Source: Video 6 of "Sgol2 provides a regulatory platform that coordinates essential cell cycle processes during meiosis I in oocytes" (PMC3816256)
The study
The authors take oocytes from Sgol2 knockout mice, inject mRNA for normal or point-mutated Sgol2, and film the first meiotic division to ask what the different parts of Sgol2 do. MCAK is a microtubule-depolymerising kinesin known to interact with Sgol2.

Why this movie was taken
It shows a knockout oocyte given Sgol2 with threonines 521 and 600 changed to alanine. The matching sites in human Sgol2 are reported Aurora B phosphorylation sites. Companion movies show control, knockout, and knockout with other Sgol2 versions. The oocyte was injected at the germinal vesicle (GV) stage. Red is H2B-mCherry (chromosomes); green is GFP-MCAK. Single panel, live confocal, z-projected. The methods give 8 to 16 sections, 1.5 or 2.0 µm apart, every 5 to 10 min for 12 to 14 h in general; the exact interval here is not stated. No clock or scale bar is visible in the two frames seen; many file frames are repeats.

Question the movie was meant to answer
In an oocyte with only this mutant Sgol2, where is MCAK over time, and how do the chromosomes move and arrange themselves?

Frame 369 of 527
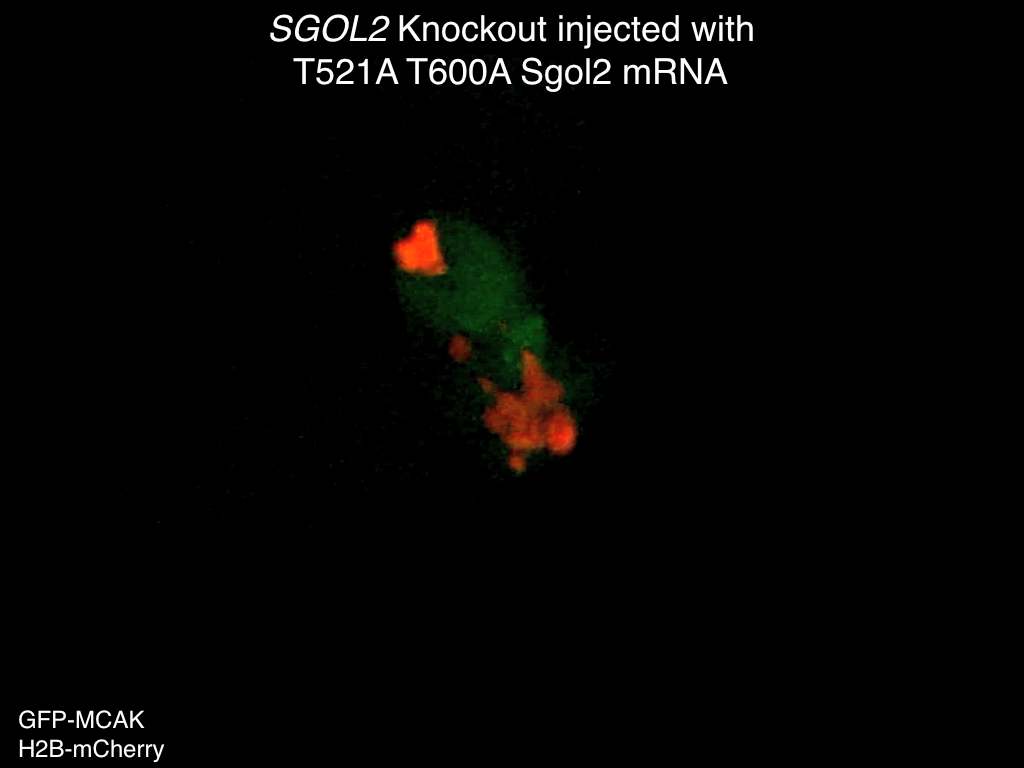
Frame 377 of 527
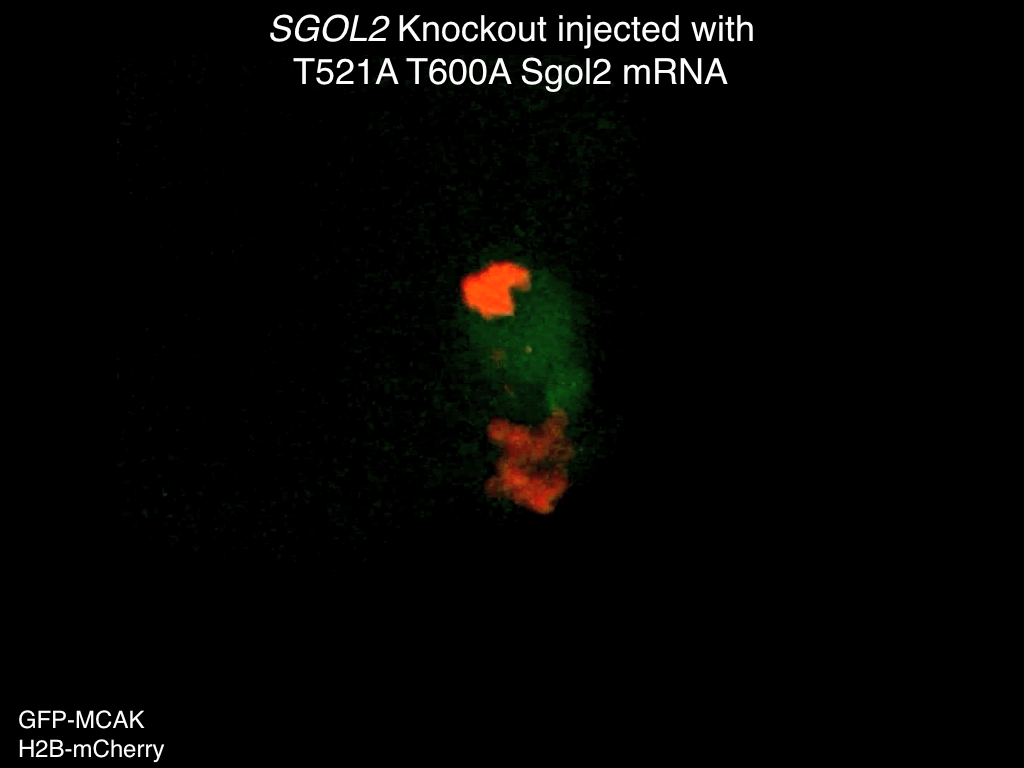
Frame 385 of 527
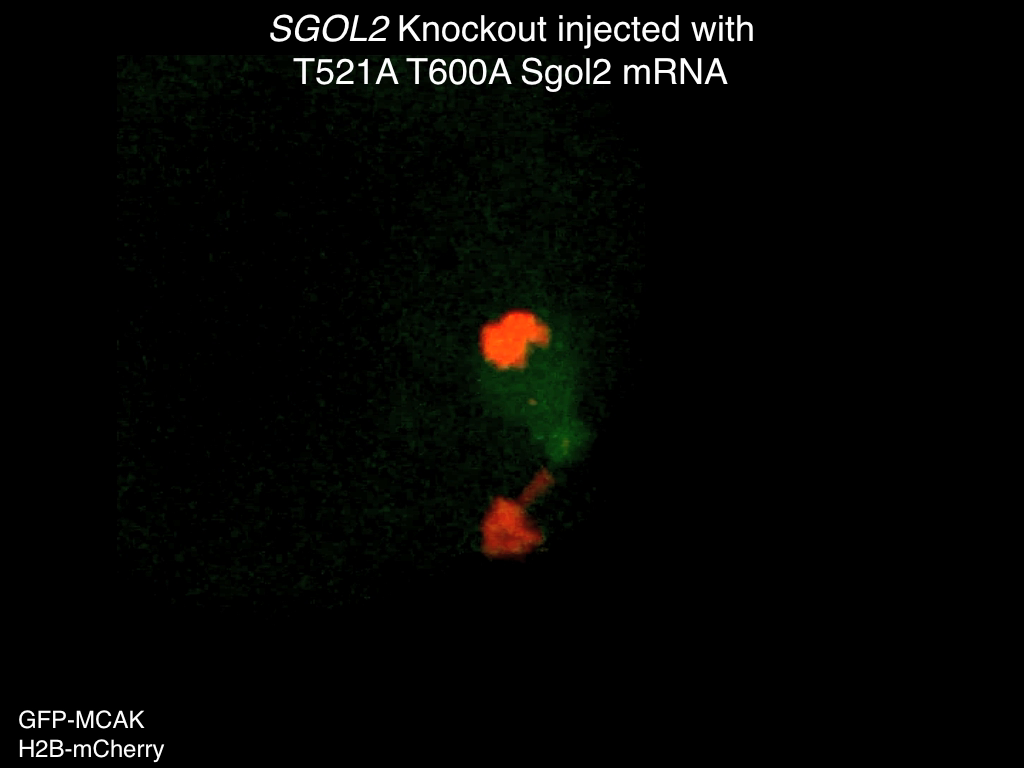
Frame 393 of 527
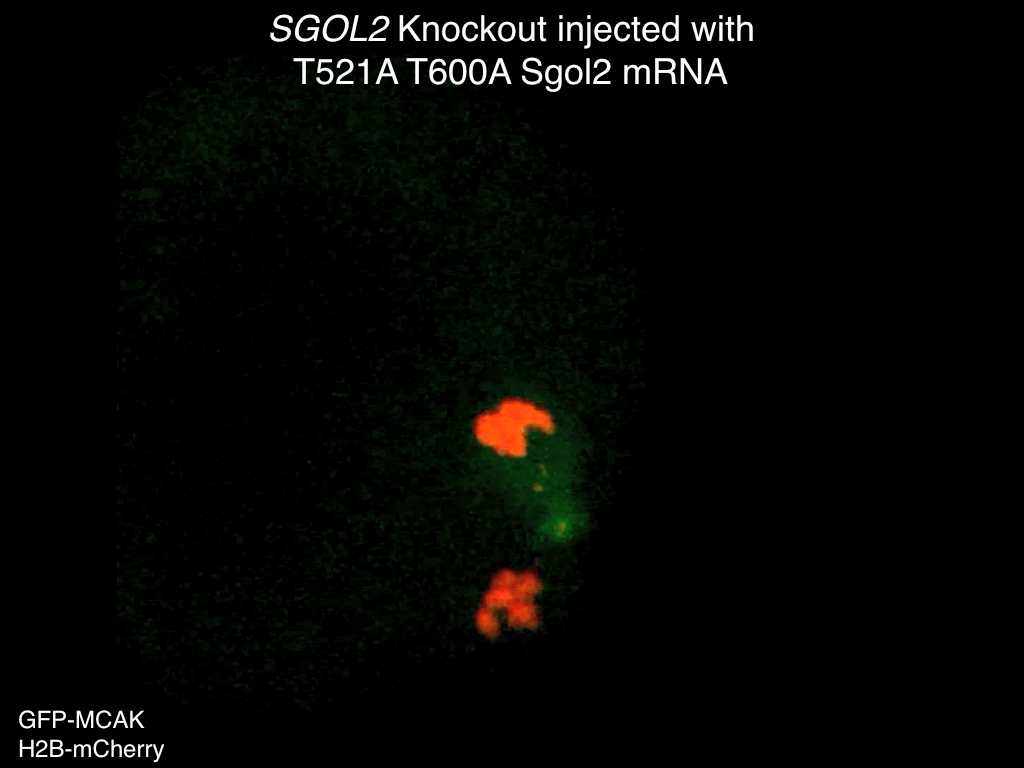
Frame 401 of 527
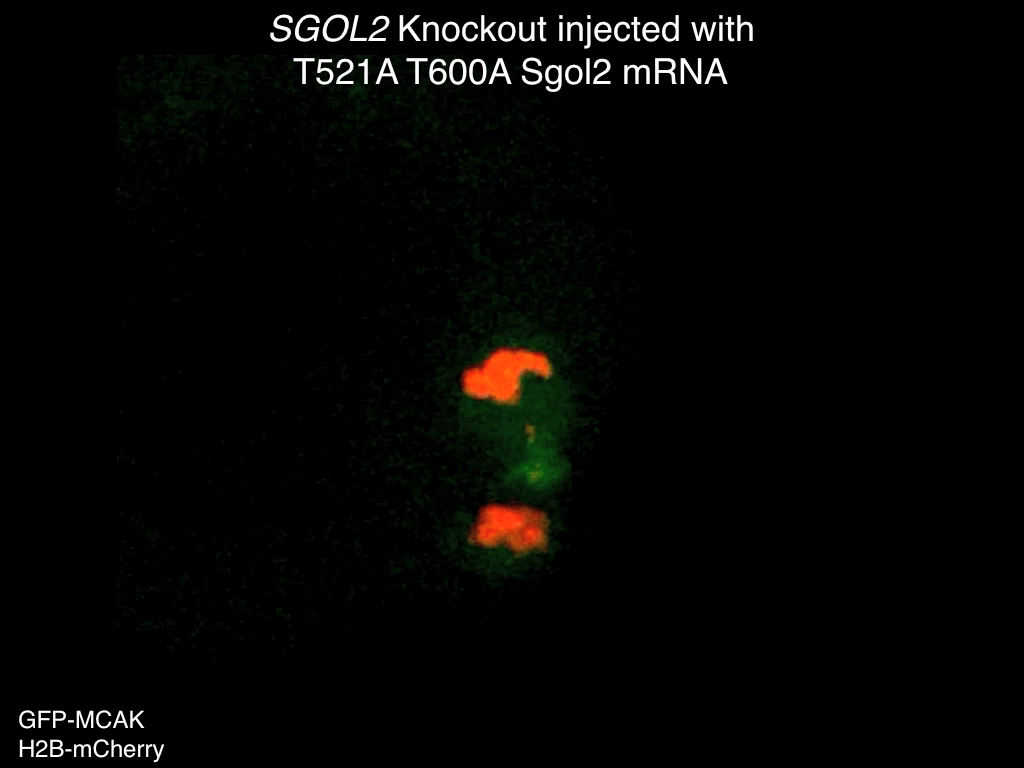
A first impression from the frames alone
Tiny chromatin specks with unusually strong MCAK sit in the midzone. Frames: one to three tiny H2B-positive specks recur between the sets at 377, 385, 393, 401, 409, 417 and 425, roughly in line with the axis. Several look richer in MCAK relative to H2B than the chromosomes. They end close beside the MCAK bar. Inference: they could be chromatin torn from trailing chromosomes, perhaps centromere-bearing pieces holding MCAK, or H2B trapped in midzone material. If they are true fragments, stretching may have broken chromosomes. Recurrence argues against pure noise, but continuous identity is not proven.

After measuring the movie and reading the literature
Tiny chromatin-like specks between separating egg chromosomes
In one dividing mutant mouse egg, one to three tiny histone-labelled specks lay between the separating chromosomes at 8 of 8 time points in a row; they may be small left-behind pieces of chromosome, but no DNA or centromere stain was made and none of five other movies shows the same row.

Nothing in this movie can show whether the specks contain DNA or a centromere, or whether a chromosome broke. That needs DNA, CREST and gamma-H2AX stains and more oocytes; here n is 1.

When this mutant oocyte enters anaphase its chromosomes are still scattered and some are stretched, with rods trailing from the polar-body set. Small red dots then appear between the two sets. They are real: a spot detector found none at 24 of 24 time points from 165 to 349, then at least one compact dot at 8 of 8 points from 373 to 429. They are near the resolution limit and hold perhaps 5-20% of a dyad's H2B signal, a rough upper estimate. No such dots lay elsewhere in the cytoplasm over those times, although the same detector found granules in the H150E oocyte.

The MCAK claim is weaker. Blue light at the dots in this two-label movie shows that compression has washed out their colour, and they sit in bright MCAK haze. Corrected for both, 13 of 18 dots are greener relative to red than any of 9 dim chromatin samples; away from the MCAK bar it is 9 of 14. The brightest dot of all is not. Red-only dots placed in one real frame and recompressed did not give the excess, but that was JPEG, not the movie's own codec. A modest excess on most dots stands; 'unusually strong MCAK' does not.

Are they chromosome pieces? Their timing, red colour and place fit chromatin left behind as stretched chromosomes retract, and I put that at 50%. Against it, spacing between dots changes from 8 to 22 pixels, no thread is resolved, and none lies between the sets at 437. A few tiny specks can be glimpsed among the egg's chromosomes later, but the detector backs only one clear case in 8 time points, so I do not claim that they return. Trapped H2B aggregates remain likely enough (28%). Centromere-bearing pieces get about 10%.

None of five other movies shows the same row; H150E has one brief granule-coloured dot. Control and knockout offer only a few late time points, so no link to the mutation is tested.

The paper's Fig. 6 shows this oocyte at about frame 437, when the dots are gone, and the passages I read mention no fragments. Fig. 5 supplements and Fig. 8 were not opened. The nearest paper opened proposes centromere breakage by merotelic pulling in mitosis. What is left as new is one suggestive oocyte.

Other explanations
1. Aggregated H2B-mCherry, or vesicles, caught in the midzone (about 28%). For: compact, changing spacing, some specks in the MCAK bar, green excess on 13 of 18. Against: no such dots elsewhere in the cytoplasm from 165 to 429, and timed to chromosome retraction.
2. Ends of lagging chromosomes or chromatids grazing the imaged volume (about 10%). For: sections 1.5-2 um apart; a larger dim lagging piece at 373-381 is then lost. Against: specks are small and sharp for 8 time points.
3. Autofluorescent granules (about 9%). For: H150E cytoplasm has many, and one dot near its midzone. Against: those have green about equal to or above red (73,85,57; dot excess 45,49,34), while most specks here are red-excess.
4. Noise or compression alone (under 3%). Against: 8 of 8 independent points and high red contrast. Compression does explain much of the yellow/white look.

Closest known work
Nearest opened: PMC2878296 (passages), review/hypothesis that merotelic attachment in mitosis breaks chromosomes at the centromere. Same: spindle pulling can make fragments. Differs: somatic cells, no Sgol2 or MCAK, no live specks. What is left as new: only that compact H2B specks lie in the anaphase I midzone of one Sgol2 T521A T600A oocyte.
PMC13192740 (passages opened): juvenile mouse oocytes, 92.2% with anaphase I lagging. Same: live meiosis I lagging. Differs: no midzone specks in the passages seen.
PMC4855533 (abstract only): trapped chromatin at the intercellular bridge breaks when abscission is early; somatic cells.
PMC10068936, PMC11754672 (abstracts only): mouse oocytes with DNA breaks in meiotic maturation; not stretching.
PMC3816256 (source, passages and figures opened): no specks found.

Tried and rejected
Strong MCAK loading on every speck: 5 of 18 are no greener than ordinary chromatin, and haze plus chroma loss explains much of the look. Noise: rejected by 0 of 24 before and 8 of 8 after. Granules: detector finds 7-12 per frame in H150E cytoplasm, so it works, but none in this cytoplasm then. Thread between specks: not resolved. One continuous track, and return of the specks to the egg: not established; none between the sets at 437, and only 1 of 8 later points has a clear egg-side hit. My first draft overstated that return and left out two compact specks (373 and 381) with low green; both are now counted.

